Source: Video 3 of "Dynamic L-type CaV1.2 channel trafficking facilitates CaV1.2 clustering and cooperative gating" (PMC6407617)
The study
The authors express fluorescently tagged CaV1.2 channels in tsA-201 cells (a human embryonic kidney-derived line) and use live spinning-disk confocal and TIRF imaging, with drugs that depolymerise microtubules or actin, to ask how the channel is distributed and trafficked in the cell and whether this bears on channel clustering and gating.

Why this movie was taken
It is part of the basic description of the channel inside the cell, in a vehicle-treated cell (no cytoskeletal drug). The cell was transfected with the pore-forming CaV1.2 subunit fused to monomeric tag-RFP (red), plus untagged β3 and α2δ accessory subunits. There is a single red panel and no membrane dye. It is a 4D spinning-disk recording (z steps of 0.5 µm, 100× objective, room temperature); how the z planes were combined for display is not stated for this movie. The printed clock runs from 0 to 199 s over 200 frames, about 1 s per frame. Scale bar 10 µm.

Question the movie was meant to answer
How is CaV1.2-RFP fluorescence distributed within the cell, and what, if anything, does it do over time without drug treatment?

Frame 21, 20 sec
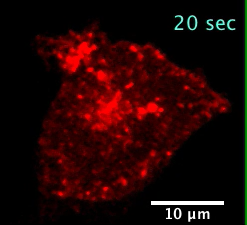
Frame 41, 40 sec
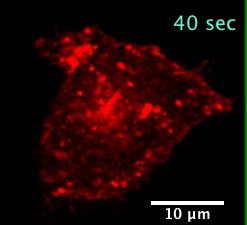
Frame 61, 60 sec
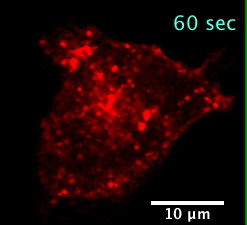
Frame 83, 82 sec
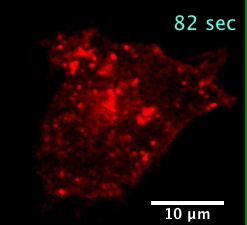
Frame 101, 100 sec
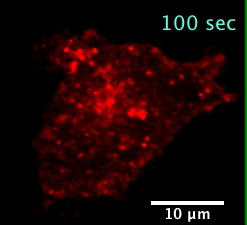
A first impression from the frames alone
The core's thin arm appears to end on a long-lived stationary body; when that body leaves, the core changes layout. Seen in frames: a small CaV1.2-RFP rod or doublet stays within about half a micron from about 5 to 79 s. The bar and later the arm point at it, and at 62-85 s the arm seems to reach it. From about 82 s it appears to move outward. A similar punctum lies roughly 2-2.5 µm further out by 96-100 s, while the core breaks into foci by 100 s. Established knowledge: recycling tubules can be held under tension between microtubules, motors and endosomal contact sites. Inference: the body may be a distal anchor or a docked carrier fed by the tubule, and its release may let the line collapse. A faint spot remains near the old position at 96 s, so identity is uncertain. The order of events, anchor loss then core breakup, is not in the notes.

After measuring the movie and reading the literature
Parked vesicle pair splits; one leaves, one stays
In one cell, two channel-carrying spots sat side by side for over a minute before one moved away and the other stayed, and the central mass and its thin arm did not collapse when this happened.

Limits first: this is one event in one cell. Depth, membrane continuity and cause cannot be tested in a display movie, and no second movie resolves a comparable arm (0 of 5 opened).

The first reader saw a small body beyond the thin arm of the central CaV1.2 mass, and suggested that it anchors the arm or is fed by it, so that its departure lets the core rearrange. The body is real; the anchoring role is not supported.

Until 80 s the body stays near one place, creeping about 0.8 um. It is better described as two foci than as one rod in 51 of 68 frames; a rod wins in 4 and 13 are undecided. From 81 s one member travels out at 0.15-0.2 um/s and is 2.6 um away by 94 s, while another stays at the old site in most frames for at least 35 s more. The 'faint spot' is therefore most simply the member left behind.

The arm does not point to the body at first (0 of 37 frames at 13-49). A line toward it appears before departure (8 of 12 frames at 70-81) and is at least as clear afterwards (12 of 12 frames at 98-109, 34 of 40 at 160-199). So the line did not collapse. Contact is not shown: paths to other puncta are as good about half the time. An earlier fixed-hub measure suggested a weaker arm after frame 103, so the answer depends on following the core's own movement.

At the departure the core's layout is among the most stable 2-3% of times, and it turns by an ordinary 10-11 degrees. Against this reading, the largest core reorientation of the movie comes 22-27 s later, close to one of the two biggest layout changes; a slower turn of its outline had begun before departure. Comparable layout changes occur near frames 24, 49, 131-136 and 175. A single event cannot exclude a delayed link, but the stayer still occupies the site then.

Long parking is uncommon: 3 of 48 spots lasted 60 s or more, none in jittered nulls. This is in line with the source's roughly 8% stationary or confined tracks. The source also shows lingering and splitting vesicles and names break-and-run; its 4D Figs. 2, 3 and 6 show no such arm event. Other papers describe pausing and motor-stretched endosomes, movement after fission, and vesicles kissing tubular endosomes.

Best reading, inferred: an ordinary paused pair separates. Fission against undocking is untested, and a tubule-fed carrier remains possible at about one in ten.

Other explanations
1) Anchor under tension whose loss collapses the line or core: about 0.05. Test came out against: core stable at departure, line toward the site in 12 of 12 frames at 98-109, no step correlation of arm and body bearings (0.035, n=18, p=0.89; a slow-trend correlation of 0.40 exists). For: the delayed reorientation at frames 103-108. Since the stayer still occupies the site, an anchor may not have been lost. 2) Carrier fed or released by an arm: about 0.12. For: line appears at frames 58-81 before the release, and a spot runs outward along the axis at about 103-110 (a check kymograph). Against: body is bright for 50 s with no line, and contact is no better than to other puncta. 3) Projection overlap of arm and body: compatible with the best explanation; untestable without z planes. 4) Leaver is an unrelated vesicle passing by while a single rod dims: about 0.06. Rod fitted better in 4 of 68 frames and 13 were undecided; against it, the track leaves the body continuously. 5) Drift or repeated frames: about 0.02.

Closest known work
Nearest: PMC6407617 (source, opened). Same channel and cells, lingering, confined tracks, and break-and-run; differs in that splitting is shown near the membrane. What is left as new is only this one intracellular example beside the core, with one member staying. PMC3091875 (opened at passages): tubule fission is needed before the remaining endosome moves; different cargo, inhibitor evidence. PMC4071412 (review, opened at passages): endosomes run and pause, pause at crossings and ER contacts, motors stretch and break tubules. PMC9359993 (opened at passages): vesicles kiss and leave tubular sorting endosomes, like rival 2; different cargo, and I did not find whether residence times near 80 s occur. PMC4214196, PMC7948492: tubular recycling endosome fission, search abstracts only, not opened.

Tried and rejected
Rod instead of doublet: two foci preferred in 51 of 68 frames, rod in 4. Contact by best path with other puncta as controls (few per frame, 2-7): not special. Fixed-hub arm rank replaced by a recentred hub; the two disagree after frame 103. Foci count and component count: no clear step at departure. First dwell count was contaminated by the printed clock and scale bar and loose linking; stricter count gives 3 of 48 spots present at frame 10 lasting 60 s or more, 0 in each of 5 jittered nulls. Not possible here: z planes, membrane continuity, marker identity, ablation, a second event.

